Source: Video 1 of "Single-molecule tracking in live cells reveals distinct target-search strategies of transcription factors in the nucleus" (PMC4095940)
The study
The authors tag nuclear proteins with the photoconvertible fluorescent protein Dendra2 in living human U2OS (osteosarcoma) cells. Weak 405 nm pulses convert very few molecules at a time; these are excited at 561 nm with tilted illumination and filmed on an EMCCD camera, then located and linked into tracks by custom algorithms.

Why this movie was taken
It shows Dendra2 alone, not fused to any other protein, as a reference for the method and for the tagged proteins. Left panel: raw camera image (greyscale) of a small region in the nucleoplasm, where bright signal is converted Dendra2 emission plus camera and background noise. Right panel: the track reconstructed by the algorithms (green line on black), running in parallel. Exposure 10 ms with 0.5 ms dead time, so 10.5 ms per frame; the printed clock runs from 0.0 to 388.5 ms. Scale bar 1 µm. The image is a 2D view of 3D movement.

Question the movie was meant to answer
Can a single unfused Dendra2 molecule be detected and followed in the nucleus at this frame rate, and how does it move?

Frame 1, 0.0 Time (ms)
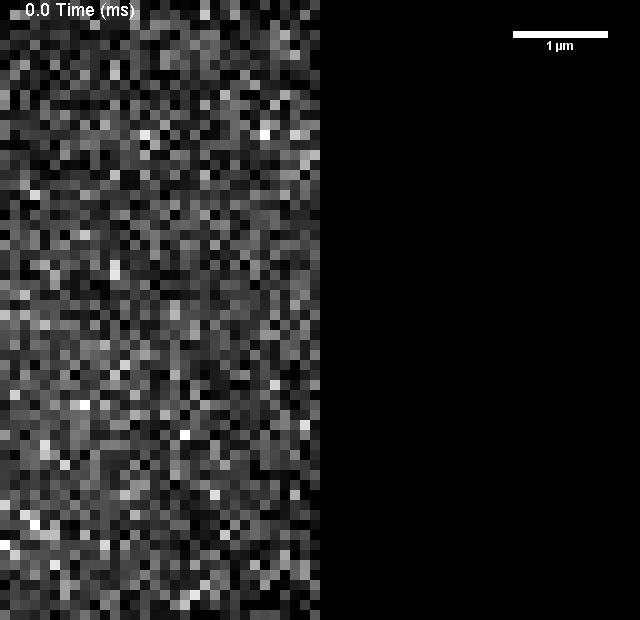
The system is the nucleoplasm of a living U2OS cell containing Dendra2, a monomeric beta-barrel protein of about 26 kDa, small enough to cross nuclear pores passively. Unfused, it carries no DNA-binding or nuclear partner domain, so it should have no specific reason to stop on chromatin. It probably moves by thermal collisions through the fluid between chromatin fibres, meeting crowding and perhaps brief nonspecific contacts. A 405 nm photon can break the protein backbone beside the chromophore, extending its conjugated system so that it absorbs at 561 nm; weak pulses leave nearly all copies unconverted and invisible here. The experiment asks whether one converted copy can be followed, and whether its path looks like free diffusion. GFP-sized proteins in other nuclei diffuse at roughly ten or more µm²/s, which would mean over half a micrometre per 10.5 ms frame and a smeared image.

At 0 ms no converted Dendra2 is recognisable. A molecule's light should spread over several neighbouring pixels, each about 0.1 µm, whereas the bright pixels here are mostly isolated and scattered, as expected of noise, and no track has been drawn. The nucleus probably holds many dark Dendra2 copies; a converted one could also be out of focus or too blurred to detect.

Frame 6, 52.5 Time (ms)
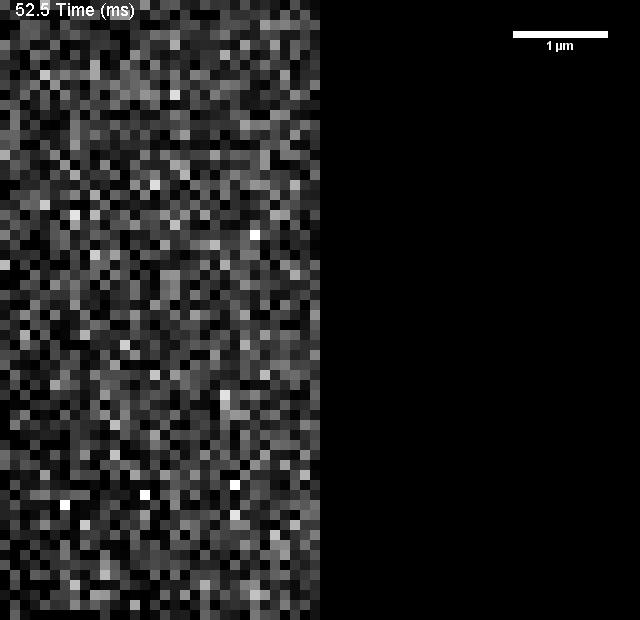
The nucleoplasm still shows no converted Dendra2 that can be told from noise, five exposures after the start. Bright pixels appear at unrelated places from one exposure to the next, with no compact multi-pixel spot persisting or moving, and the algorithm has drawn no track.

This silence tells us that activation is sparse: converted molecules are rare enough for tens of milliseconds to pass without a detectable one in this patch of nucleus, about 3 by 6 µm. That sparseness is what will let a later spot be assigned to a single molecule. It does not show that the patch holds no converted Dendra2. A free copy at roughly 10 µm²/s would cross the thin focal layer within a few exposures and spread its photons over many pixels while doing so, so some could probably pass through unseen.

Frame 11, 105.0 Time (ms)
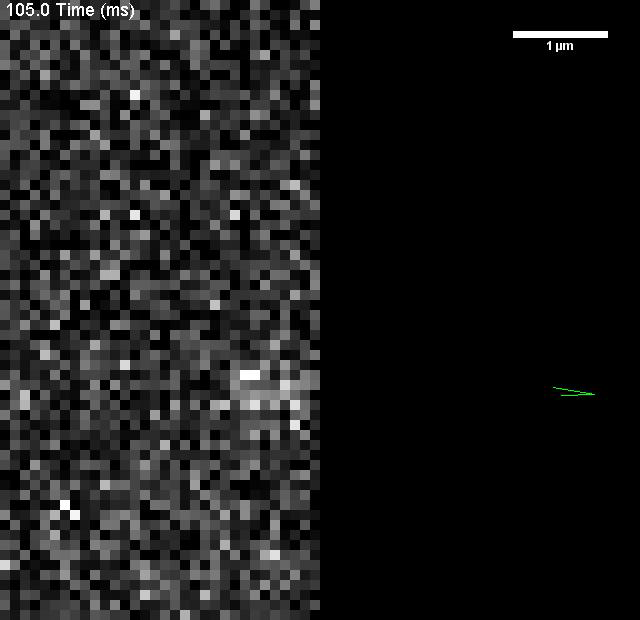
A single Dendra2 molecule has probably become detectable: a diffuse patch of signal, absent at 84 ms, appears at 94.5 ms and lies about 0.4 µm away at 105 ms. It may have just been converted, or been converted earlier and drifted into the focal layer; the movie cannot separate these.

Its light covers about 0.6 µm, wider than a stationary emitter should give, so the protein probably moved during each 10 ms exposure. The track's two steps, about 0.45 and 0.36 µm, nearly reverse direction, as random thermal collisions allow without any tether or barrier. Taken singly, they correspond to roughly 3–5 µm²/s, but two steps cannot fix a diffusion coefficient and are compatible with 10 µm²/s. The drawn track seems to run one exposure ahead of the camera image, so its return step is not yet visible there. Nothing so far suggests a stop on chromatin.

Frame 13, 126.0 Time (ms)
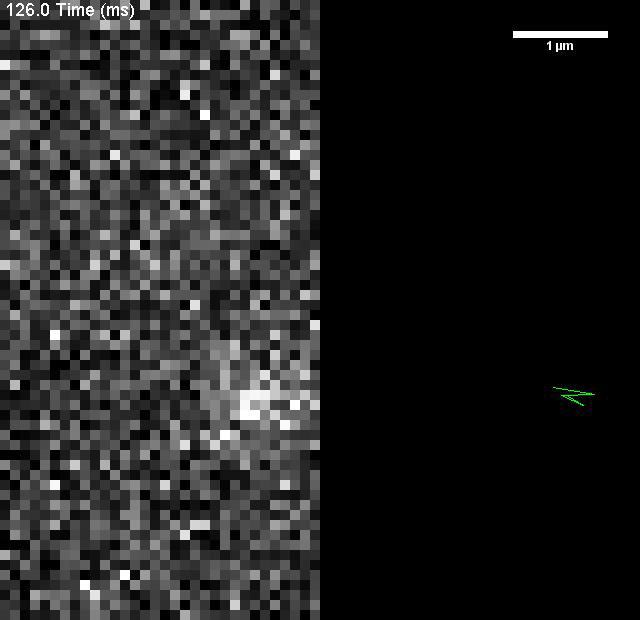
The Dendra2 molecule is probably still wandering through the nucleoplasm, with its signal changing sharply between exposures. At 115.5 ms no clear spot lies where the track places it. At 126 ms it gives its strongest signal yet, a compact core within a haze more than half a micrometre wide. Probably the protein moved out of and back toward best focus, or spread its photons along a longer path in one exposure and a shorter one in the next; blinking could also contribute.

The 126 ms spot matches the corner drawn one exposure earlier, which supports the track's lead. The track adds a step of about 0.26 µm, then one back along nearly the same line. However, a ring-like faint patch at 115.5 ms, roughly 0.6–0.7 µm off the track, is stronger than anything that noise gave near this place before the molecule appeared. It is more likely converted Dendra2 than noise. If it is this molecule, the protein moved about 0.8–0.9 µm away and 0.8 µm back, steps that alone correspond to roughly 15–18 µm²/s, and the short drawn reversals understate its speed. A second molecule passing through is the alternative. The bright core alone does not show binding.

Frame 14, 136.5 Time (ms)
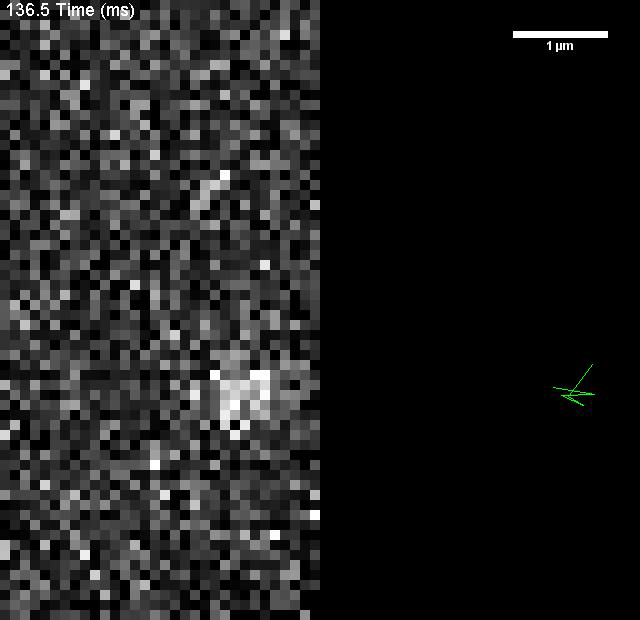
Dendra2 is still diffusing inside the nucleus, and this exposure separates a small net displacement from a real stop. Its signal centre has shifted only about 0.15–0.2 µm since 126 ms, yet its light now fills a patch about 0.6 µm across without a single core. A molecule held on chromatin in focus should give a compact spot, so the protein probably wandered back and forth within the 10 ms exposure and averaged to nearly the same centre. Defocus could also broaden the patch. At about 10 µm²/s a centre shift this small would be uncommon but not surprising, so it needs no contact or obstacle.

The patch matches the track end drawn one exposure earlier, again supporting the track's lead. The newly drawn step, about 0.4 µm in a new direction, is not yet visible in the camera image. If the next exposure confirms it, it would weaken the idea of crowding or brief contact behind the short reversals.

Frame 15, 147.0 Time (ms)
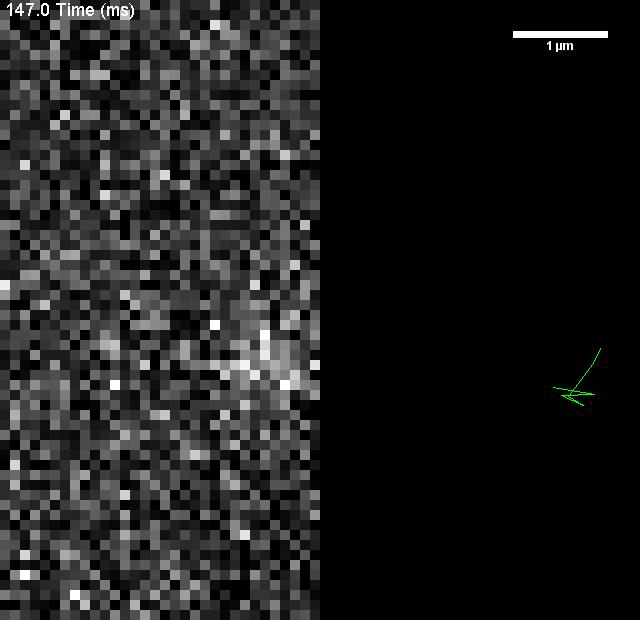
Dendra2 has moved away from the small area where it had been reversing, as expected of a protein that nothing is holding. Its signal centre now lies about 0.4–0.5 µm from its 136.5 ms position, close to the track end drawn one exposure earlier, so the predicted step is confirmed. This weakens the idea that crowding or contact was confining it, and chance reversals of free diffusion are enough to explain the earlier turns.

Its light is also dimmer and more spread out, over roughly 0.8 µm. The molecule probably covered more ground during this 10 ms exposure, moved away from best focus, or both; with a centre this broad, the track position is less certain. The next step is drawn at only about 0.18 µm in nearly the same direction, and is not yet visible in the camera image. Two aligned steps do not imply directed transport, since random steps often line up by chance.

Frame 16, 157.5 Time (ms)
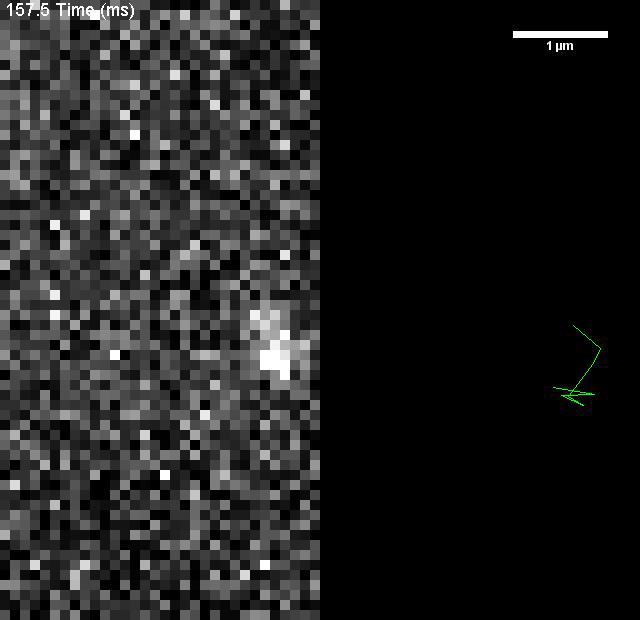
Dendra2 is still moving, and this exposure seems to record part of its path. Its signal is now the brightest yet, with a compact core and a fainter extension, together about 0.7 µm long. The core fits the short step predicted earlier, roughly 0.2 µm, and the extension points toward the next drawn position, about 0.38 µm away and not yet confirmed by the camera. The protein probably lingered near the core in good focus, then moved along the extension, although one exposure cannot give the order. A second molecule is possible but unlikely with such sparse activation.

The sharp turn weakens any idea of directed travel, and a bright core within 10 ms does not show binding. The seven drawn steps average to roughly 2.5–3 µm²/s, or about 4 after allowing for motion during exposure, so my earlier 10 µm²/s looks high for this track. Crowding may slow the protein, but detection and linking also favour molecules that happen to stay close and in focus.

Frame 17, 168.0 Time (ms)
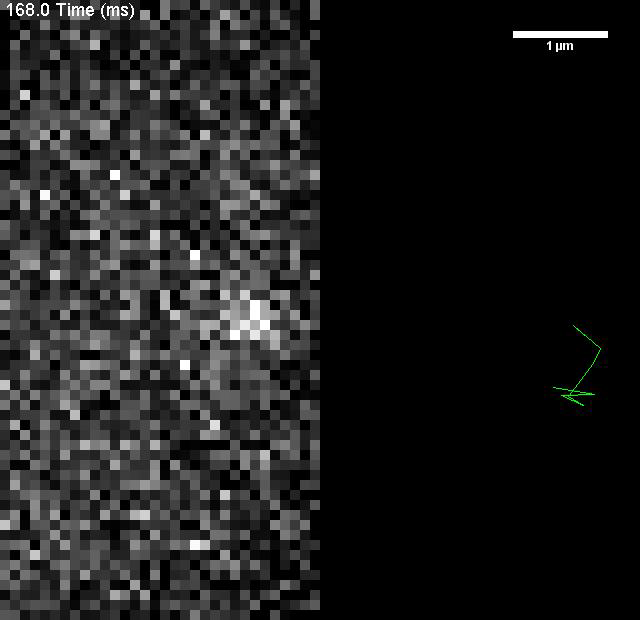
Dendra2 has moved on again: its signal centre has shifted by roughly 0.4–0.45 µm to the track end drawn one exposure earlier, so that step is confirmed. The patch now lies where the faint extension pointed at 157.5 ms. With only 0.5 ms between exposures, this favours the order I guessed: the protein spent most of that exposure near the core, then left along the extension. It also makes a second molecule less likely and rules out a lasting stop at the bright core.

Its light is weaker and uneven over about 0.6 µm, as expected if the protein kept moving during the exposure, drifted from best focus, or both.

The track looks almost unchanged, but the last segment has been redrawn along part of its length: the next step, about 0.2 µm, runs back over the line just made and awaits the camera. The algorithm therefore did find the molecule in the next exposure, and the protein probably reversed, as random collisions allow without any barrier.

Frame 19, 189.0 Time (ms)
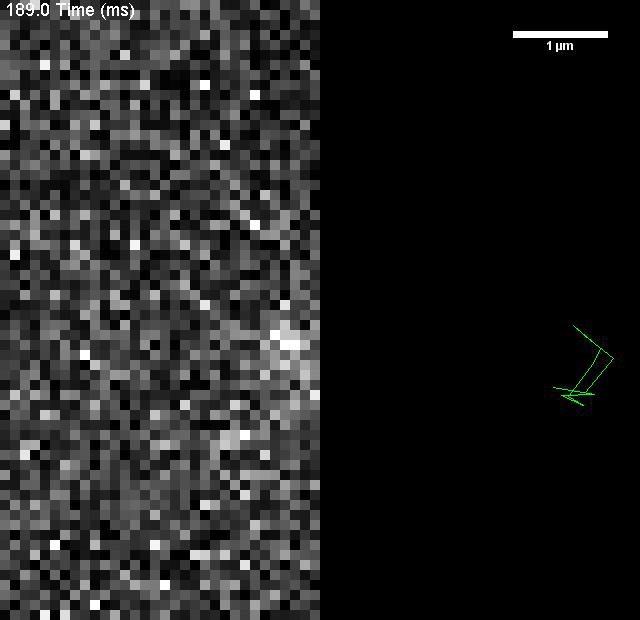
Dendra2 keeps diffusing, retracing part of its last move and then carrying on the same way. At 178.5 ms its signal has shifted about 0.2 µm back, confirming the retracing step, and gives a bright, compact core. By 189 ms it lies another 0.2–0.35 µm on, dimmer and with a tail on one side. The protein probably stayed close to one place and near focus during the first exposure, then spread its photons along a path or left best focus in the second. Moving on within about 10 ms rules out a lasting stop at the bright core.

The next drawn step, about 0.4–0.45 µm, turns sharply and awaits the camera. The tail points roughly that way. These steps still suit roughly 3–4 µm²/s, and the turns need no barrier or transport.

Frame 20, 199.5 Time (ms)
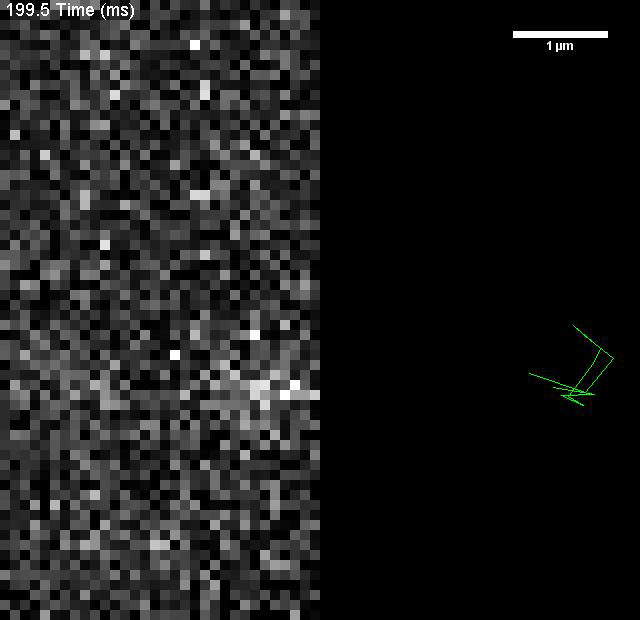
Dendra2 has diffused back into the area where it made its early reversals, and its signal centre has shifted about 0.45–0.55 µm since 189 ms. This confirms the sharply turned step and shows that the tail at 189 ms pointed roughly the right way. Random walks often revisit places, and in this 2D view the molecule may be at a different depth, so the return does not imply a binding site.

Its light is broken into uneven bright pixels over roughly 0.7 µm, without a single compact core. The protein probably travelled through this stretch during the exposure; photon noise or defocus could add to the unevenness.

The next drawn step is the longest so far, about 0.63 µm, and awaits the camera. Alone it corresponds to roughly 9–10 µm²/s, but free diffusion mixes long and short steps. All the steps together still suggest about 3–5 µm²/s, with no sign of a lasting stop.

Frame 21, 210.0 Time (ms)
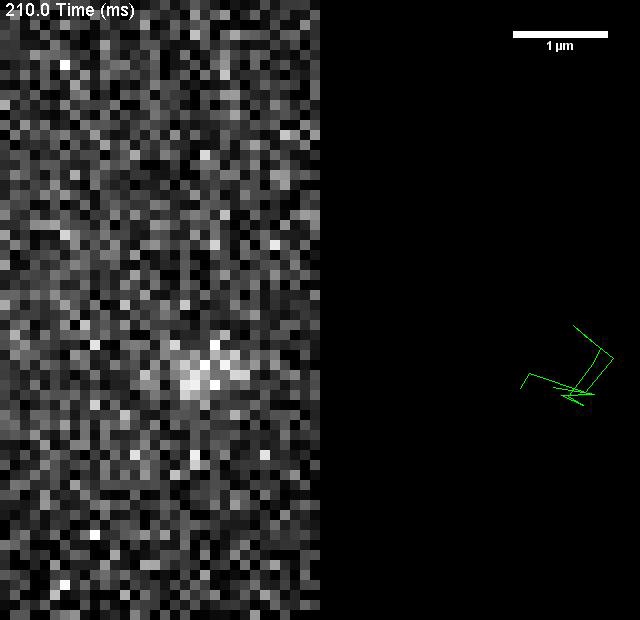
Dendra2 has made its largest confirmed move so far. Its signal centre lies about 0.65 µm from its 199.5 ms position, where only background is left, and matches the long step drawn one exposure earlier. The protein has entered nucleoplasm that the track had not reached before, which further weakens the idea that a barrier or contact was confining it to the reversal area. Sparse activation makes this most probably the same molecule, although one disappearing as another appears cannot be strictly excluded.

Its light is strong but spread over about 0.7 µm in an elongated, uneven patch. The protein therefore probably stayed near best focus while moving during the exposure. The next drawn step, only about 0.19 µm, points toward the patch's brightest side and awaits the camera. Perhaps the protein was already heading there, but photon noise could create that pattern. A long step followed by a short one fits simple diffusion, still at roughly 3–5 µm²/s.

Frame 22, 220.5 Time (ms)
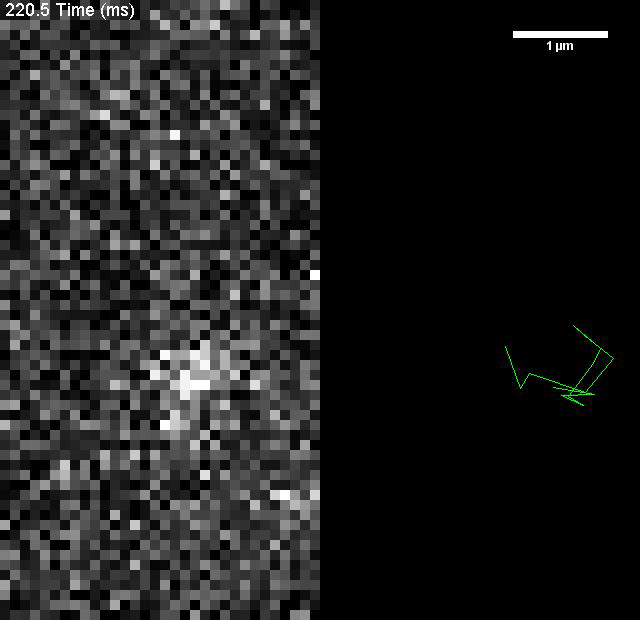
Dendra2 has made only a short net move, but it probably travelled well beyond that within the exposure. Its signal centre has shifted only about 0.1–0.2 µm since 210 ms, toward the side of the patch that was brightest then. This roughly confirms the short step already drawn, although the track point lies more than 0.1 µm from the brightest pixels.

Its light now stretches over about 0.9 µm: an irregular bright core, light reaching to one side of it, and a separate small cluster on the other. A protein held on chromatin should not usually spread its photons so far, so a small centre-to-centre step here does not mean a stop. The outlying cluster may be part of the path or just noise.

Another patch of light appears in this exposure alone, about 1.7 µm from the tracked molecule and well above the noise of the empty exposures. It is probably a second converted Dendra2 crossing the focal layer, too briefly to be tracked. Activation is therefore sparse but not limited to one copy.

The next drawn step, about 0.48 µm, turns sharply toward the core's far side, where light already extends, and awaits the camera. By itself it suggests 5–6 µm²/s, little above my range for the whole track.

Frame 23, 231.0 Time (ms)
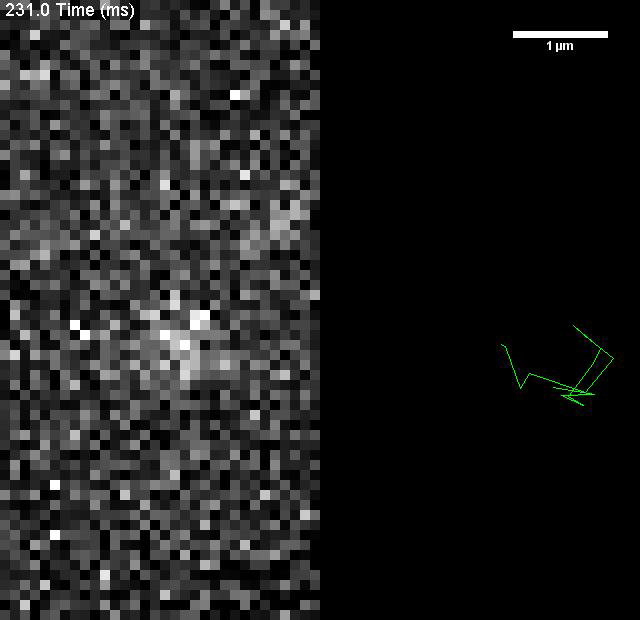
Dendra2 has moved on from its 220.5 ms position, so the wide spread of light there was not a stop. Its signal centre has shifted about 0.4–0.5 µm to the track end already drawn, confirming the sharply turned step. The light now covers roughly 0.8 µm, dimmer and broken up, with one arm reaching back toward where the molecule was. The protein probably entered the exposure along that arm and kept moving, though defocus and photon noise could also break up the patch.

A separate diffuse haze lies about 1.6 µm away, again stronger than noise in the empty exposures. It is roughly 3 µm from the extra patch at 220.5 ms, so it is more likely another converted Dendra2, blurred or out of focus, than the same one.

The next drawn step is only about 0.05 µm, the shortest so far and smaller than the likely position error for so broad a patch. At 3–5 µm²/s such a step should occur only once or twice in a hundred, but finding one in a track this long is not remarkable. A brief contact is possible; if the protein is held in focus, the next exposure should show a compact spot, whereas a broad one would favour wandering back by chance.

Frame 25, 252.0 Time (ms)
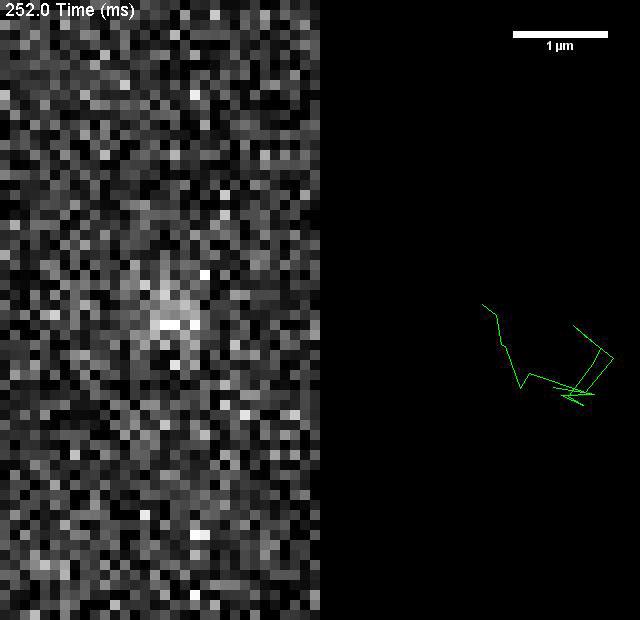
Dendra2 keeps diffusing, now in shorter net steps. The test I set at 231 ms does not settle the matter: at 241.5 ms the signal centre has shifted by less than 0.1 µm and the core has become brighter and narrower, roughly 0.3–0.45 µm wide. Chromatin-bound histone H2B, filmed in the same study, gives spots of typically 0.35 µm that shift about 0.06 µm between exposures. This exposure alone therefore fits either a brief hold or a free protein that happened to wander back. By 252 ms the centre has moved about 0.25–0.3 µm, confirming the next step, and the light is broad again, so any hold lasted no more than about two exposures.

The newest step, about 0.19 µm, awaits the camera. The last three steps alone suggest only about 1–1.5 µm²/s, perhaps slowing by local crowding. But in a track this long, diffusion at my whole-track estimate should usually produce such a run somewhere, so chance is enough. Movement in depth, invisible here, could also shorten the projected steps. The last few steps head broadly the same way, but so short a run can occur in a random walk and does not show transport.

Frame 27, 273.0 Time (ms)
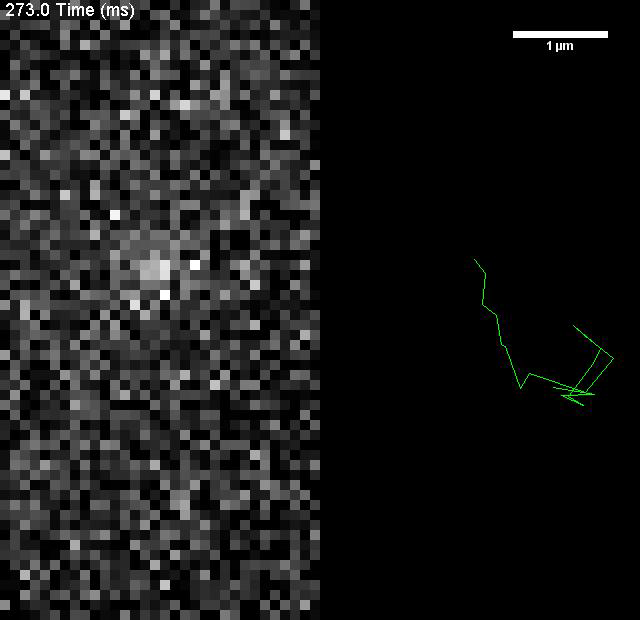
Dendra2 keeps diffusing, with two more confirmed moves of about 0.3 µm and no stop. At 262.5 ms its light is bright, with a compact core and arms to the side, and at 273 ms it is a weaker core in a faint haze about 0.7 µm wide. The protein probably left best focus a little or spent less of the later exposure in one place.

Its last five confirmed steps all lead broadly the same way, carrying it about 1.3 µm in 52.5 ms. That is unusually straight, and chromatin might be channelling it, but exposure averaging also tends to align successive steps. Transport is implausible: this would be over 20 µm/s, whereas typical cytoskeletal motors move at around 1 µm/s. Free diffusion at 3–5 µm²/s would typically cover 0.8–1.0 µm in that time, so the distance is ordinary and weakens my suggestion of slowing by crowding. The newest step, about 0.19 µm, awaits the camera.

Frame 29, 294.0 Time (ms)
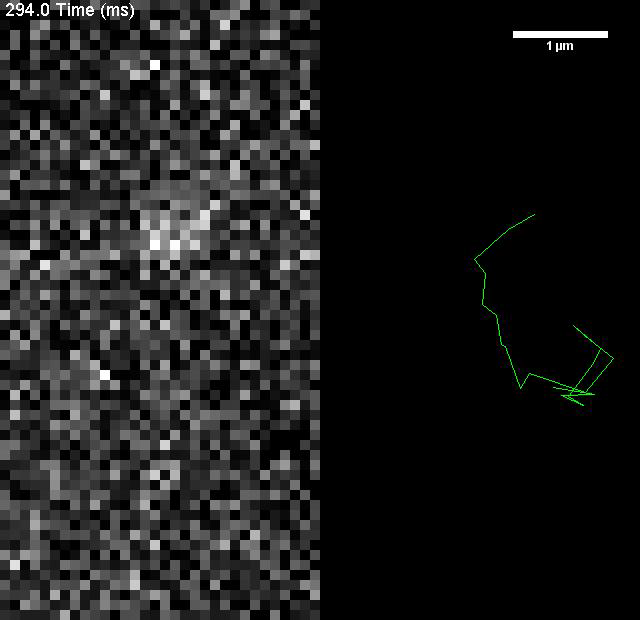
Dendra2 has turned roughly at a right angle and resumed longer steps, ending the unusually straight run. At 283.5 ms its signal centre has shifted only about 0.15–0.2 µm, confirming the short step, and its light gathers into a bright, uneven core about 0.4–0.5 µm across. The protein probably stayed near best focus and covered little ground in that exposure. A weaker patch about 1 µm away in the same exposure is absent in the next; it may be another converted Dendra2 passing through, or noise. By 294 ms the tracked molecule's centre has moved about 0.4–0.45 µm, confirming the turned step, so the bright core was again not a lasting stop.

The turn weakens my suggestion that chromatin was channelling the molecule, although a channel can bend and one step cannot exclude it. The light now spreads unevenly over about 0.8 µm, with an arm reaching toward the next drawn position, about 0.31–0.36 µm away and awaiting the camera. The protein may have left along that arm, though photon noise could imitate it. The two newest steps alone give about 2–6 µm²/s, consistent with my whole-track estimate.

